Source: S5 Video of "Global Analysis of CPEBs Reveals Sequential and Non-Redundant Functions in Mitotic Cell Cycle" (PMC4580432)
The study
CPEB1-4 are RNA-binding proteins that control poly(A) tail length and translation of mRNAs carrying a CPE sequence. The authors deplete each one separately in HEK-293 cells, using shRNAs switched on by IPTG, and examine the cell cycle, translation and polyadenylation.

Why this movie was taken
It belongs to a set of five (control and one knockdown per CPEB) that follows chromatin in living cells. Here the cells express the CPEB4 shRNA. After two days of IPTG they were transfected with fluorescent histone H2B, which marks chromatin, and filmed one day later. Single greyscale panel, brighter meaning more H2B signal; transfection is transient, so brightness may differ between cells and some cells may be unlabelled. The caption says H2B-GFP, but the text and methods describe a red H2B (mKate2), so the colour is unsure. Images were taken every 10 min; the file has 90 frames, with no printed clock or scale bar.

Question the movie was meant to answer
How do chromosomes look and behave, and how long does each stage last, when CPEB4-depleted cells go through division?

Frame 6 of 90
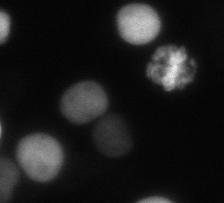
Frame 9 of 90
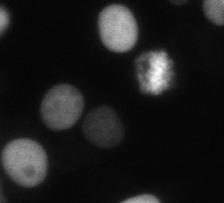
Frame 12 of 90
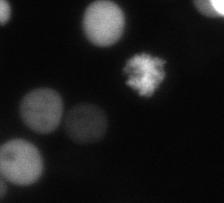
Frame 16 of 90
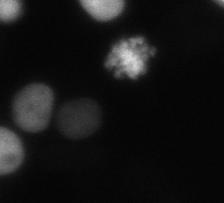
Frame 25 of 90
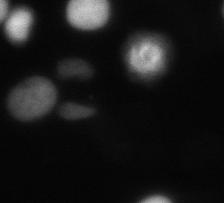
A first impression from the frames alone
Two cells build a plate, leave polar chromosomes outside it, then lose it after similar times. Seen: each cell forms a central band within about 50 min of condensing while chromosomes stay beyond it on both sides. The band later stops being recognisable, at about 2.5-3 h in each cell. Established: kinetochore motor failure can leave polar chromosomes, and prolonged metaphase pulling can cause cohesion fatigue. Inference: the similar sequence suggests a shared primary attachment or congression defect followed by secondary scattering, so late disorder need not reflect the initial fault. Rotation could hide a plate, especially in the first cell.

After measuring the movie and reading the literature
Stuck cells form a loose plate, lose it
Two of three cells filmed dividing after CPEB4 depletion gather only part of their chromosomes into a central band, lose the band after about two and a half hours and do not regain it while followed; in one of them the first disappearance looks like the plate turning towards the camera, but turning alone does not explain why it stays lost.

The first reader saw two CPEB4-depleted cells form a plate with chromosomes stranded on both sides, then lose it after similar times. In pixels this holds for 2 of the 3 cells that can be followed through plate formation; the third, a dim cell in the same field, divides normally.

Within an hour of condensing both cells have a bright central band, with only about 55-66% of H2B signal inside a strip that holds 83-87% in two normal plates. The flanking signal is there from the beginning, so it precedes any fatigue. The band is lost at about 150-160 min in cell 1 and 140-160 min in cell 2, and in neither does it return while the cell is followed: 0 of 70 and 0 of 11 later frames.

What the loss means is less clear. In cell 1 the band's axis swings through some 60 degrees, then the band gives way to a round disc or ring about as wide as the plate was long, with no growth in chromatin area. A spindle turning its pole to the camera would look like this. But rotation alone should bring the thin band back at some later time. Elongated outlines do return; they are evenly thick and never regain the contrast. So turning may explain the first disappearance in one cell, while lasting disorder is the better account of what follows. Cell 2 dissolves gradually and gives no verdict.

The link to cohesion fatigue is reasonable but untested: HeLa cells under a CENP-E inhibitor keep polar chromosomes, scatter at 164 +/- 50 min and then rotate their spindles (PMC3149067). Another study shows apparent dispersal that was only rotation (PMC6320846). Nothing here resolves sister chromatids, poles or kinetochore motors. After about 14 h cell 1 still divides along one axis, with a bridge.

The CPEB2 knockdown cell shows a similar flanked plate that fades, recovers, becomes irregular and divides; the control and CPEB3 cells do not. Against a knockdown cause, the affected cells carry about three times the H2B signal of their normal neighbour, and being adjacent they may be related.

The paper prints cell 1 in Fig 2A with the plate at 1 h and a disordered mass at 7 h 50, and mentions 'some defects in metaphase plate formation', but stresses cytokinesis. The images of supplementary Figs E and G could not be displayed. This is a new case of known behaviour, useful mainly as a caution: the cell displayed for its late bridge had a metaphase fault many hours earlier.

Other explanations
(1) Cohesion fatigue as the reason for the lasting loss: about 45% in either cell. For: 140-160 min sits within 164 +/- 50 min after NEBD in HeLa under CENP-E inhibition, with polar chromosomes and later spindle rotation (PMC3149067); band never returns. Against: no chromatids resolved; chromatin area does not grow; ring geometry in cell 1; cell 1 still divides into two masses. Compatible with rotation, which follows scattering in that paper. (2) Rotation only: about 10%. For: ring, swinging axis, returning elongated outline; apparent dispersal that was a tilted spindle in PMC6320846. Against: 0 of 70 frames with a recovered band. In cell 2 the hollow-centre ratio is low at f60-63 but also at f54 with a band present, so it gives no verdict. (3) H2B overexpression or light damage, about 30% as contributor: interphase signal (segments merged with neighbours) about 93-94 for the two affected cells, 28 for the normal cell beside them; 42 and 36 in the normal S1 and S4 cells, 75 (merged) in the affected CPEB2 cell; gains may differ between movies. (4) Shared lineage or abnormal ploidy: the two cells are neighbours and may be related, so independent n could be 1; untested. (5) Focus drift or splicing: disfavoured; the edge-sharpness measure itself was uninformative.

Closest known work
Nearest: PMC3149067 (opened), plates held in metaphase, including under a CENP-E inhibitor that leaves polar chromosomes, scatter at 164 +/- 50 min in HeLa and spindles then rotate; same sequence and time, but with drugs or other defined perturbations, other cells, and chromatid loss demonstrated. PMC6320846 (opened): polar chromosomes with apparent dispersal that was spindle rotation, poles imaged; HeLa S3, VEGFR inhibitors. PMC4580432 (source, opened): prints the same cell. Listed by search only, not opened: PMC3492190, PMC7475649, PMC12157408. Left as new: only that the sequence occurs in two HEK-293 cells of the CPEB4 shRNA line, and that the cell printed for its late bridge had a plate fault many hours earlier. My CPEB4 searches returned no other report of it.

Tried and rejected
My own first conclusion, that cell 1's loss is mainly a change of view, was narrowed: band contrast reaches 1.5 in 0 of 70 later frames. The in-band fraction as a measure of plate loss: does not change across the loss. Edge sharpness as a test of going out of plane: uninformative. Hollow-centre ratio in cell 2: not specific; no known end-on plate was available as a positive control. Tracking of the CPEB3 plate failed, judged by eye. Search for H2B overexpression causing arrest gave no direct precedent.

